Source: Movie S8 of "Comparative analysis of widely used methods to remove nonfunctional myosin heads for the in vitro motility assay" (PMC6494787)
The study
The authors adsorb myosin motor fragments from rabbit fast skeletal muscle to coated glass, add fluorescent actin filaments and an ATP-containing assay solution, and compare preparation procedures meant to deal with nonfunctional ("dead") motor heads.

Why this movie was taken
It tests one preparation step by itself. The motor fragments were mixed with 1 mM MgATP before and during adsorption to a trimethylchlorosilane (TMCS) surface, with no affinity purification and no blocking actin. The caption calls the fragment heavy meromyosin (HMM), but the figure it cites used single-headed subfragment 1 (S1), so S1 is likely. A control without MgATP during adsorption is a separate movie. Bright objects are actin filaments labelled with rhodamine-phalloidin; the motors are not visible. Single fluorescence panel, 133.3 x 133.3 µm (about 0.26 µm per pixel), 4.98 frames per second, 100 frames (about 20 s if played at recording speed), 28.0°C.

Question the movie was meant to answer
On motors adsorbed in the presence of MgATP, which actin filaments move, what fraction of them, and how fast?

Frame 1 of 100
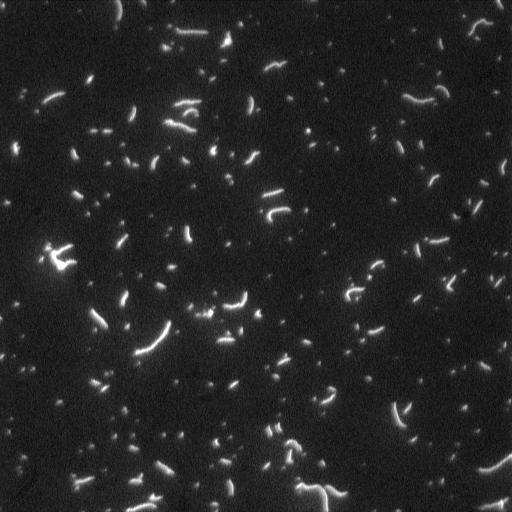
Rabbit skeletal myosin fragments, unseen here, are fixed to the TMCS surface and hold rhodamine-phalloidin actin filaments close to the glass. The fragments are probably single-headed S1. In a working assay, each head binds actin, swings as it releases phosphate and ADP, then lets go when it binds new ATP. Many heads doing this out of step slide a filament along its axis, pointed end leading. A dead head instead grips actin and does not release with ATP, so even a few can brake, pin or break a filament. The experiment asks whether MgATP present during adsorption leaves fewer such heads, perhaps by altering how the fragments attach to the surface; that mechanism is a guess.

The surface has captured well over a hundred actin pieces, from near-diffraction-limited specks and rods of 2-4 µm to a few filaments about 10 µm or longer, plus one bright clump that is probably aggregated or bundled actin. Filaments stay sharp along their length, consistent with binding at several points. Some form hooks only a few micrometres across, tight for phalloidin-stiffened actin, so heads are probably holding those bends. Active heads pushing against a pinned point or dead heads freezing a shape could both produce this. One frame cannot show sliding, so the moving fraction and speed remain open.

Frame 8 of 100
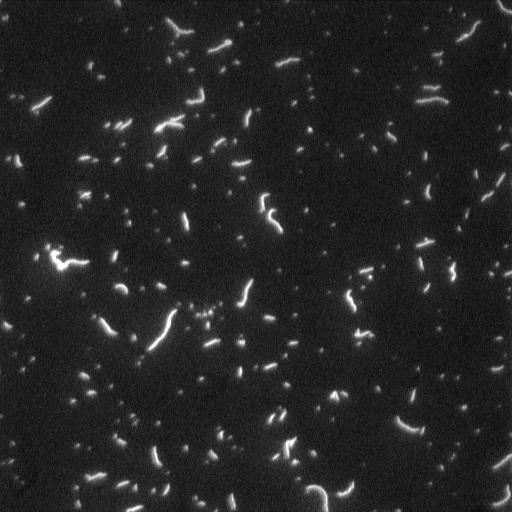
Active myosin heads are now sliding nearly every actin filament longer than about 2 µm, so MgATP-treated motors on this surface clearly work. Over about 1.4 s, several leading ends advance 3-5 µm, roughly 2-3 µm/s by eye, and do so steadily rather than in jumps. Each filament's rear follows its own path, as expected when many heads hold and push along its length. Headings differ between neighbours, which rules out flow or drift and fits polarity setting each direction.

The earlier note's pinned or frozen hooks look wrong for several filaments: they are turns in progress, with the tail threading through the bend behind the lead. At the bright clump, one arm draws in while another lengthens by about 3 µm, so probably a motile filament is threading past a stationary core.

Several near-diffraction-limited specks stay exactly in place. Dead heads may grip them, or they may be stuck directly to the glass; a reliable moving fraction needs longer tracking.

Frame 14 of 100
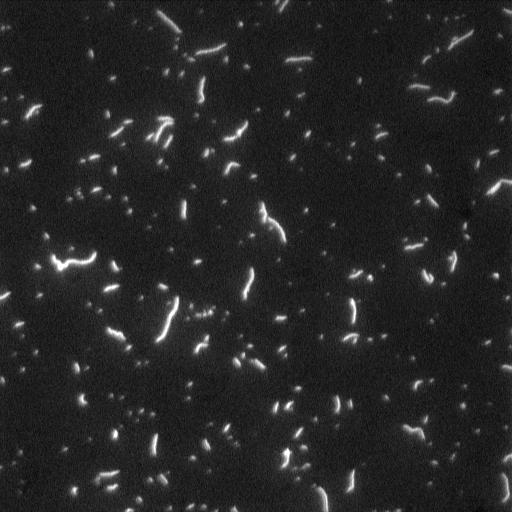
Active heads keep the filaments sliding at a near-constant pace, and length makes little visible difference. Over 1.2 s the longest free filament (about 12 µm) and a rod of about 4-5 µm each advance roughly 3 µm, or 2.5-3 µm/s. The long filament's rear keeps pace with its front, so no strong local brake shows. This suggests that detachment rate, rather than head number, sets the speed. HMM on similar surfaces is usually faster, so the pace would fit directly adsorbed S1, though ionic conditions also matter.

Near one another, two filaments slide in opposite directions, and one bends sharply at its lead. Thermal swinging of the free tip before the next head catches it probably steers such turns. The hooked filament beside another has straightened as its tail cleared the bend.

The clump's core, called stationary earlier, is shrinking while its arm extends, so much of it was probably moving filament. A row of specks and several isolated ones remain fixed.

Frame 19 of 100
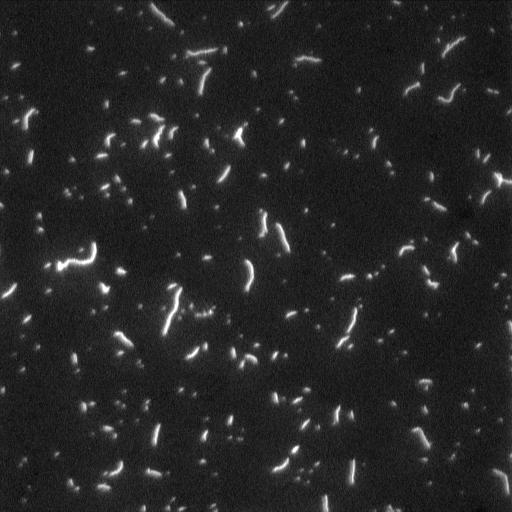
Active heads keep driving most filaments at about 2.5 µm/s; the longest free filament moves about 2.6 µm in 1 s, with front and rear in step. Many pieces near the resolution limit move too, so even very short actin meets enough heads to stay bound and be pushed. The fixed row of specks and several isolated spots still do not move.

The bright clump behaves mostly as one long filament, contrary to the first note's aggregate reading: its far arm has followed through the bend while its lead curls away, leaving a bright knot at the rear.

Some pieces separate, but these are partings of filaments that had only crossed. A 5 µm filament slides away from a short piece at its tail; the two were separate rods on different headings before they overlapped about 1 s ago, and the short piece keeps sliding its own way. Another filament slides along a speck that has sat there since the first frame, so the speck is not its severed tail. Elsewhere, two filaments that converged from different directions merge into a bright, compact object and then start to draw out of it, each along its own heading.

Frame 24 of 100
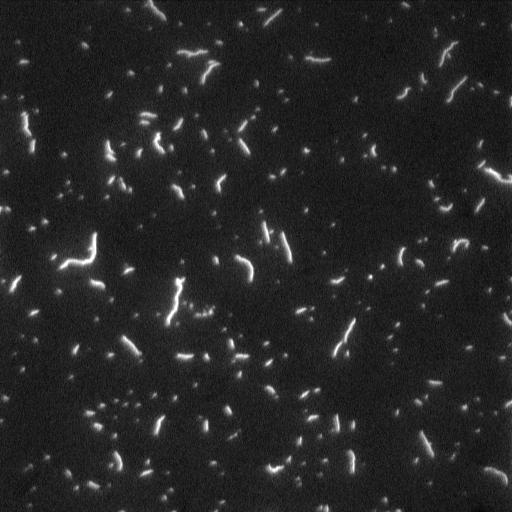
Active heads keep pushing at the same pace, and filaments can meet without stopping: the longest free filament still advances about 2.7 µm in 1 s while a short piece runs into its lead and overlaps it. Its rear does not slow, so the encounter adds little drag, probably because each filament is still held and pushed by its own heads.

The Y-shaped bright object now separates into two rods of about 4 µm, with their outer ends moving opposite ways. A broken filament keeps one polarity, so its halves should slide the same way; two overlapping filaments of opposite polarity fit better here. The clump filament also gains about 3 µm at its lead while its rear knot thins with the end nearly in place. A folded tail paying out would do this, though a second short filament leaving is possible.

An S-shaped filament straightens as it slides, and others curve into new turns. The row of specks and several isolated ones remain fixed, so their binding outlasts many ATP cycles, whether by dead heads or by the glass.

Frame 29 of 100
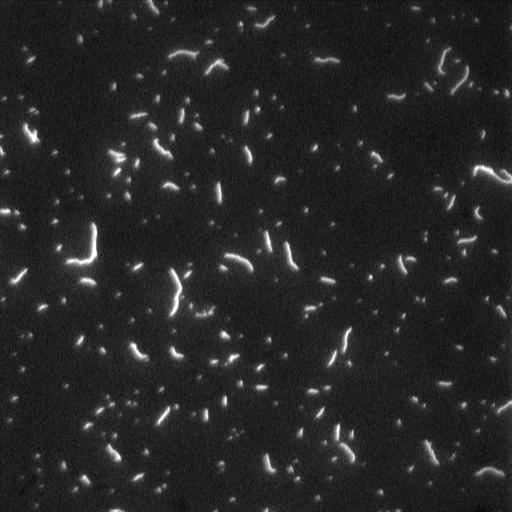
Active heads keep pushing through contact: the short piece that met the 12 µm filament has slid clear on its own heading, while the long filament bends the other way and threads through a kink, its rear still advancing about 2.5 µm in 1 s. The encounter probably steered its lead without slowing it.

On the filament from the former clump, lead and rear now both advance about 2.5 µm. Its rear is no longer lagging, which fits the folded tail having paid out.

The oppositely directed rods keep separating, supporting two filaments of opposite polarity. Elsewhere, two pieces that lay end to end part sideways while sliding the same way. They were two separate filaments until one caught up with the other about 2 s ago, so they part after one has followed the other's path; neither has broken.

A faint rod-like streak seen a second ago now shows as separate specks. It was a chance line-up: faint short pieces had wandered next to a speck that has been fixed from the start, and they now spread around it. Such short pieces meet few heads at once and probably hang on loosely. Nothing here shows actin being torn, so the fixed row of specks need not have formed that way.

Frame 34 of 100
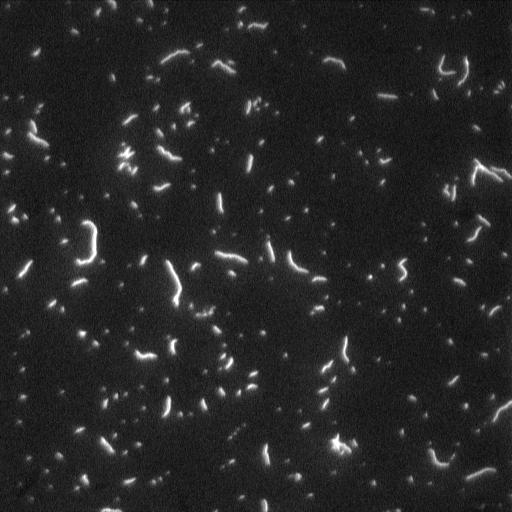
Active heads keep nearly all the longer filaments sliding, and a collision shows that they go on pushing when a path is occupied. Two filaments of 4-5 µm meet head-on; their rears still close in by about 2-3 µm in 1 s, so actin piles up in a bright knot. Some may be stacking or buckling there, since nothing shows the leads getting clear yet.

Free filaments hold their speed. The 12 µm filament's rear advances about 2.5 µm through a kink that stays put, and the former clump filament curls its lead sideways while its rear follows by about 2.7 µm. Heads behind each lead probably hold the actin on that track. Elsewhere an overlapping bright pair separates into two filaments.

The long-fixed row of specks is unchanged. Around the isolated fixed speck, the faint short pieces have now strung out into a line about 5 µm long. They change places with no steady heading, as expected for pieces so short that few heads hold them at any moment.

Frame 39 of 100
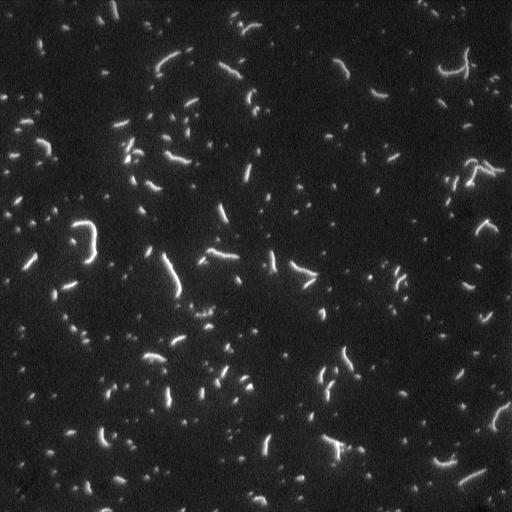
Active heads push both members of the head-on pair past the encounter: their bright knot opens within about 1 s into a T of two straighter rods, with one end reaching well beyond the pile-up. Overlap with brief buckling now fits better than a lasting jam, and no large fragments are obvious.

Elsewhere, what looked like a tightly S-bent filament of about 6 µm comes apart into two rods. About 1.6 s ago these were two separate filaments; one slid into the side of the other, the pair drew an S while they overlapped, and now each continues on its own. A passing short piece beside them adds to the impression of fragments. No snapping is needed.

Free filaments still cover about 2-2.5 µm in this second. On the long hooked filament, the rear slides around the bend as the lead extends. Far from it, a U-shaped filament's lead runs into another filament's side without halting either.

The persistent row of specks stays put. The faint line beside the isolated fixed speck breaks up as its short pieces drift apart, one of them leaving altogether, while the speck itself does not move.

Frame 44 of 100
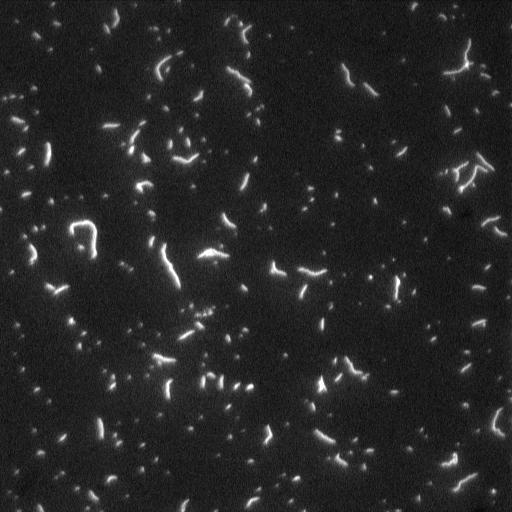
Active heads carry the head-on pair fully clear: the T separates into two rods of about 6 and 4 µm with a gap between them, supporting passage with overlap rather than a lasting jam. New encounters follow. A short piece merges with the lead of an 8 µm filament, brightening its middle, yet the longer filament's rear still advances about 2.5 µm in 1 s. Two short rods meet and merge into a bright triangle; they were clearly separate a second ago, so the brightness is overlapped actin.

The 12 µm filament advances 2-2.5 µm nearly straight, while the long hooked filament's lead curls back toward its rear, which keeps following.

An inverted-V object splits into two rods both sliding the same general way. It was made by two separate filaments, one of which slid up to the other less than 2 s ago, so this is a parting, not a break at the kink. Conversely, the two rods that had formed the S line up again, with short pieces beside them, into one straight streak of about 6 µm. Crossings on this crowded surface therefore make actin look both broken and joined when neither has happened.

The fixed row of specks stays bound.

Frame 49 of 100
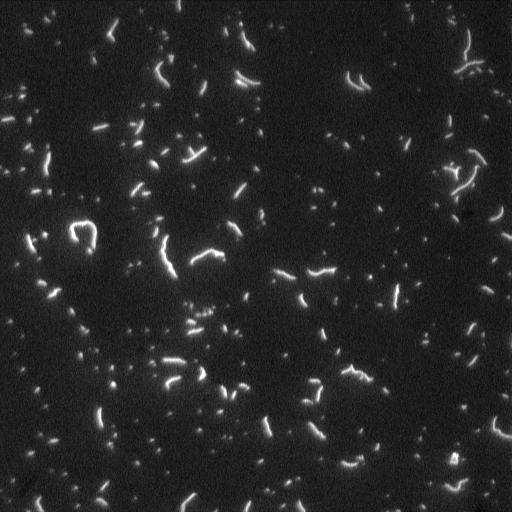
Active heads move overlapped actin both ways at once. On the 8 µm filament, the bright patch left by the short piece passes from its middle toward its rear while the filament advances about 2 µm the other way. A cross-linked piece would be carried along, so heads probably drive each by its own polarity. Likewise, 6 and 4 µm filaments approach from opposite directions and slip side by side without halting.

The bright triangle opens into a hook, then a short piece and a rod with a gap between them. They match the two rods that entered it, so they had overlapped rather than broken.

The 12 µm filament advances 2.5-3 µm in 1 s, and the long hooked filament curls further inward as its rear follows. One bent filament, however, gathers into a compact bright knot. Its front had run onto an isolated speck that has been fixed since the first frame, and it goes no further while the rear keeps closing in. Heads along the body are therefore probably driving it into a gripped front. The speck is a likely place for dead heads, though actin stuck directly to the glass could also stand in the way. The fixed row of specks is unchanged.

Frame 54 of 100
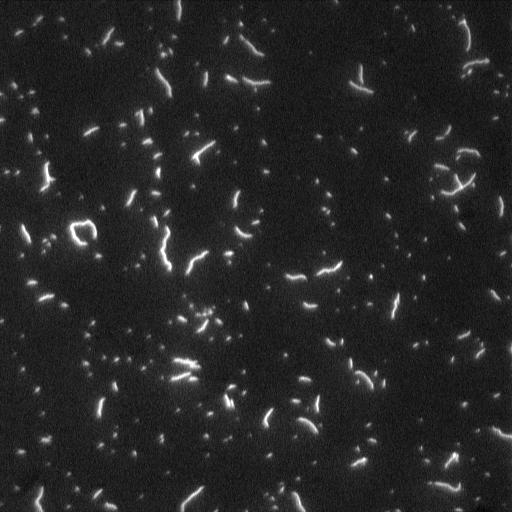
Active heads finish the pass proposed last time: the short piece reaches the 8 µm filament's rear, separates, and slides off at least a micrometre the opposite way. The longer filament keeps its length and advances about 2.6 µm in 1 s, so this looks like two overlapping filaments of opposite polarity, not a severed tail.

The compact bright knot also opens into a rod of 4-5 µm. One end emerges from it at sliding speed on a new heading while the other end is still at the fixed speck. The front was probably held there for about a second and then let go, or turned aside, so this grip was not lasting. A kinked filament becomes a smooth hook as short pieces come away from it; several short pieces had slid into it in the previous 2 s, so overlap explains the change without breakage.

The long hooked filament's lead curls inward while its rear climbs the other arm, making an almost closed loop 6-7 µm across. Heads along the track probably hold this bend against actin's stiffness. The short piece near its rear slides away independently. The 12 µm filament advances a little over 2 µm; the fixed row of specks stays bound.

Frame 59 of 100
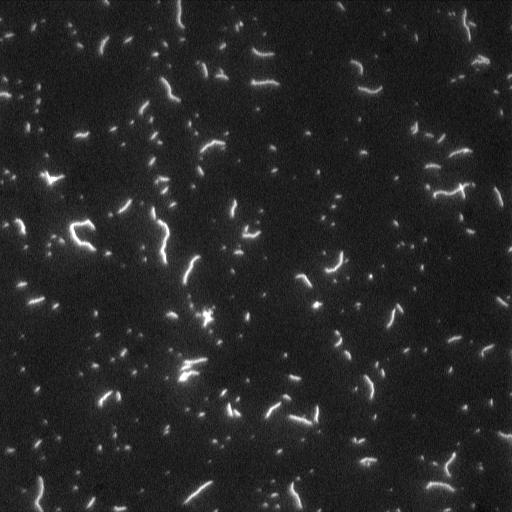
Active heads can bend a filament tightly without locking it into a circle. The lead of the long hooked filament advances about 2.5 µm outward across the gap its rear has just left, while the rear climbs the other arm, so the loop opens. The heads' hold on that bend was therefore only transient.

Crossings usually leave motion intact. A short rod slides about 3 µm across a filament of about 10 µm, nearly at right angles, while that filament continues on its own heading. An arched filament and a short piece at its foot part in opposite directions, favouring overlap over severing.

The fixed row of specks behaves differently. A rod of about 4 µm drives its front into the row and does not come out the far side: its rear advances about 2 µm while the rod shortens into a bright patch on the row. A second short piece also slides in. Something at the row, perhaps dead heads or stuck actin, seems to hold the front while active heads push the rest in.

Elsewhere one short rod shrinks into a bright knot: its rear closes in while its lead barely moves. A gripped front, folding or overlap could explain this. The 12 µm filament advances 2-2.5 µm.

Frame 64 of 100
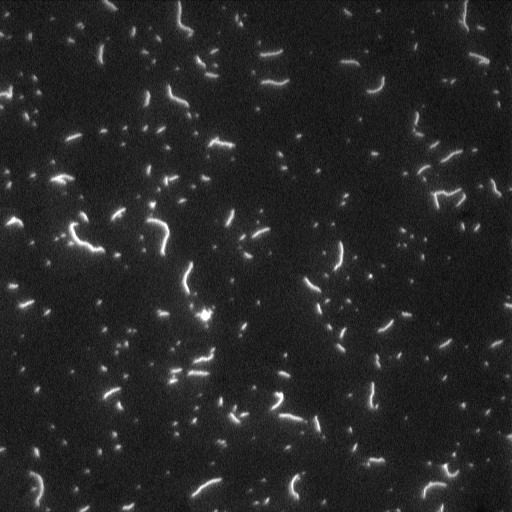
Active heads push each piece along its own polarity, so bright overlaps keep resolving. One paired bundle separates within 1 s into two longer rods sliding one way and two short ones sliding the other, by roughly 2-3 µm each, which fits opposed overlapping filaments better than a jam. The knot that looked gripped last time opens into a short rod, so folding or overlap may have been enough.

The row of specks does not release its catch: the rod that ran into it has become a compact bright clump that stays in place, well over half again as bright as the bare row.

The long hooked filament's rear rounds its bend, leaving behind a rod of about 2-3 µm that keeps sliding straight ahead. The rod comes away at a sharp corner. The tail there was no brighter than the rest of the filament beforehand, and the hook is shorter by a similar amount. A snapped tail is therefore the likelier reading, where bending was tightest, although a second filament lying exactly end to end would look alike.

The rod crossing the 10 µm filament gets clear; the longer filament's lead turns almost 90° while its rear advances about 3 µm. The 12 µm filament also turns its lead, its rear advancing about 2 µm. Several isolated specks stay exactly in place.

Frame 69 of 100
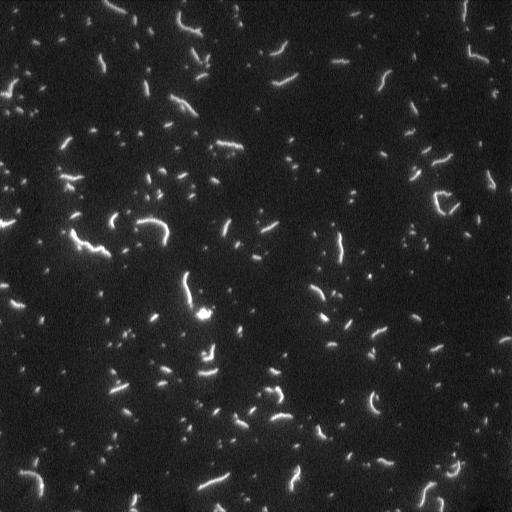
Active heads keep nearly all the longer filaments sliding at an unchanged pace. The two longest, both about 12-14 µm, each advance their leads 2.5-3 µm in 1 s. One extends its turn while its rear climbs into the bend. The other loses the hook at its rear but becomes wavy, with bends only a few micrometres apart. Because its lead does not lag, a meandering tip whose path the body follows fits better than buckling against a gripped front, though a mild, brief brake remains possible.

On a sharply kinked filament, lead and rear both move 2.5-3 µm while the corner hardly shifts, so heads there probably hold the track rather than the actin. Elsewhere, a bright kinked filament straightens as short pieces separate from it, where overlap or breakage would look alike.

An 8-9 µm filament runs onto a speck beside the stationary bright clump and appears to lengthen, probably by overlap, while its rear still advances nearly 3 µm. Several isolated specks remain exactly fixed.

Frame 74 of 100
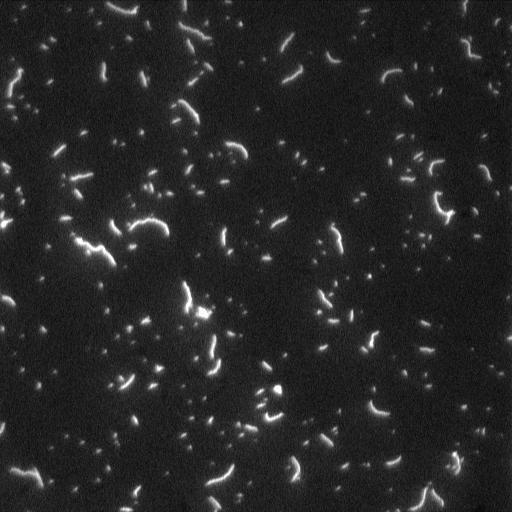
Active heads carry the filament that reached the bright clump over the fixed speck at its side without a measurable stop. Its rear advances about 2.6 µm in 1 s, and its front comes out past the speck and bends a little as it skirts the clump. Its apparent length returns from about 10 to 8.6 µm as front and speck separate again, so the earlier lengthening was overlap and no actin is folding up there. A fixed speck therefore does not have to brake a filament that slides across it.

Elsewhere, a bent 3-4 µm rod gathers into a bright knot within about 0.6 s as its lower end closes on the upper. Earlier knots reopened, so a lasting grip cannot be assumed.

Other motion is unhindered. The arched 12-14 µm filament advances both ends 2.5-3 µm. The wavy one matches that at its lead, which is now straight, while bends persist behind, favouring a meandering track over a brake. On the kinked filament, the rear is drawn through the corner as a short rod slides across its lead. Several isolated specks remain bound.

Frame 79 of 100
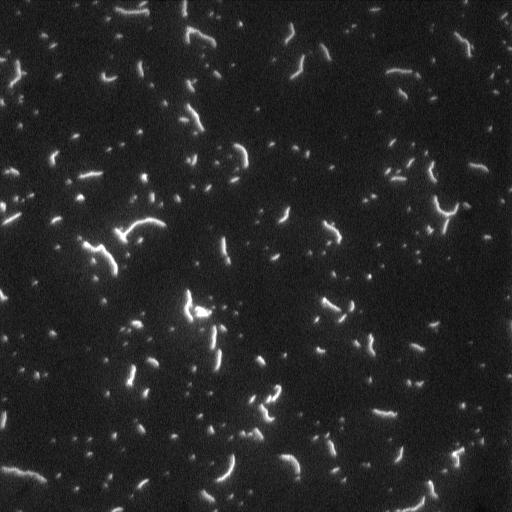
Active heads keep the filament beside the bright clump sliding: both ends advance about 2 µm in 1 s at a constant length of about 8.6 µm, so neither the speck it crossed nor the clump beside it acts as a brake on it. The knot formed last time opens into a hooked rod of 4-5 µm as one end slides out, again favouring a brief hold or folding over a lasting dead-head grip.

A new knot forms where a rod of about 3 µm has its front on another isolated speck, fixed since the first frame: the rear closes in and the actin gathers over the speck. Specks thus stop some fronts and let others by.

The wavy filament gives better evidence for a meandering track. Both ends advance 2.5-3 µm while its main kink stays in place, so actin threads through bends that heads along the path probably hold.

The arched filament's lead runs into a 5 µm rod sliding on a different heading; its rear does not slow. Elsewhere, a U-shaped filament seems to grow a stalk as one arm and the stalk lengthen by about 3 µm in different directions. Overlapping filaments explain this better than branching, since no branching protein was added. Several isolated specks remain bound.

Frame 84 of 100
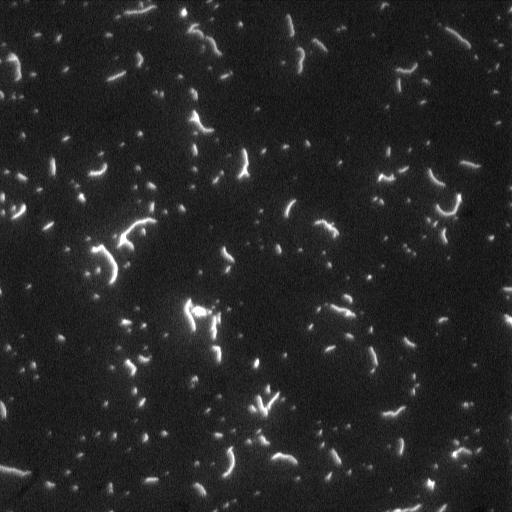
Active heads resolve the apparent branch: the stalk slides about 2.7 µm away, leaving a gap, while the U-shaped filament keeps threading through its bend. That confirms overlapping filaments rather than branched actin.

Heads also carry both partners through the crossing at the arched filament. Its rear advances about 2.8 µm in 1 s as the rod slips across its lead on its own heading. The wavy filament again moves both ends 2.5-3 µm past a fixed kink, and the filament beside the clump slides on at similar speed.

Two rods, however, collapse into bright knots, their rears sliding in while their fronts stay where they are. One front, on a rod of about 5 µm, sits on a faint speck that has been fixed since the first frame; the other has stopped where no speck was visible. Heads are probably driving both rods into gripped fronts, with dead heads the likely grip, but earlier knots reopened, so a lasting hold cannot be assumed.

Below the bright clump, two rods that had come to lie end to end part again. They have been separate filaments for the last few seconds. The front one advances nearly 3 µm, while the rear one's front comes to a stop and bends as its tail keeps coming. Several isolated specks remain bound.

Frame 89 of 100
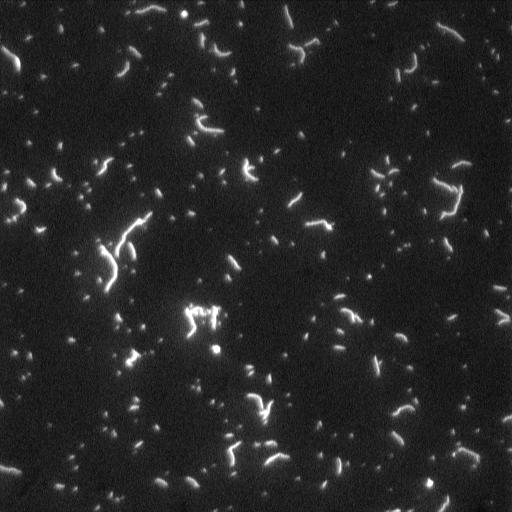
Active heads keep pushing even when a filament's front is held. Below the bright clump, the front rod slides on about 2 µm, while the rod behind it shrinks from a 4 µm bent rod to a compact spot: its tail closes in by about 3 µm in 1 s as its lead barely moves. Its front is probably gripped, perhaps by a dead head, though no fixed speck was visible there. Two bright knots from last time also stay closed and in place, so some holds may outlast the brief ones seen earlier. A third, on an isolated speck, lets go after about 2 s: short pieces slide out of it and the speck is left where it always was.

The nearby clump now shows a row of specks between the sliding filaments. These sit where the fixed row lay before actin piled onto it, so the mobile part of the clump is shifting and the original row is coming back into view.

Elsewhere the crossing rod is now clear of the arched filament, whose lead advances about 3 µm as a short piece overlaps its rear. The wavy filament still moves about 2.5 µm, and several isolated specks remain bound.

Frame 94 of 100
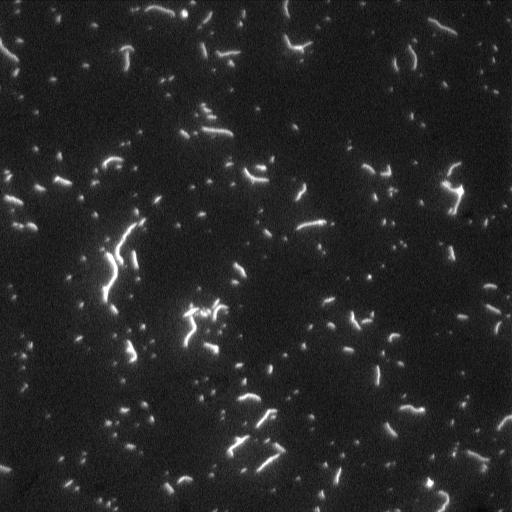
Active heads reopen the compact spot below the bright clump: it extends into a rod of about 4 µm within 1 s, leaving on a new heading. Its front was therefore held for about 2 s and then let go, or turned aside. Another bright knot nearby likewise lengthens into a rod of 5-6 µm. Two knots elsewhere stay closed and fixed, one of them on a long-fixed speck, so they remain better candidates for dead-head grip or aggregates.

A new pile-up forms where two filaments meet end to side: their far ends close in by about 2.5 µm while the junction stays put and brightens, fitting overlap or buckling at a slowed lead. Conversely, a V-shaped pair parts into an arch and a rod, as overlapping filaments would.

Free motion is undiminished. The arched and wavy filaments advance about 2.3-3 µm, and a hooked one straightens as it slides off two specks that have been fixed from the start. At the clump, piled-up actin is leaving and the bound row dims toward its earlier brightness, while the neighbouring filament slides on about 2.4 µm.

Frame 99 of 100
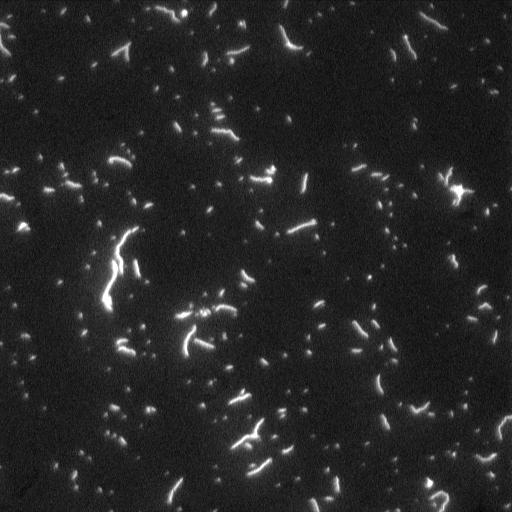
Active heads are still sliding nearly all the longer filaments at about 2-3 µm/s, and tracked speed stays at 2.4 µm/s throughout, so motor activity shows no decline over the 20 s. The wavy filament's lead advances about 2 µm while a short piece coming the other way runs over it and makes it bulge and brighten; its rear keeps pace. A bent filament moves both ends 2.5-3 µm while its corner stays put, again suggesting that heads hold the track.

At the end-to-side pile-up, heads drive more actin into the fixed junction, which becomes a bright star. A thin arm of about 3 µm emerges from it, so at least one end is probably escaping. Two short rods also merge into a compact knot, by overlap or folding.

Beside the clump, a filament slides fully clear while the core's specks stay bound, and most of the actin that had piled onto them has gone. Two isolated bright knots remain fixed too; dead heads, glass or aggregation could hold them.

The motors therefore leave few lasting brakes on longer actin, but this cannot be credited to MgATP from this movie alone.

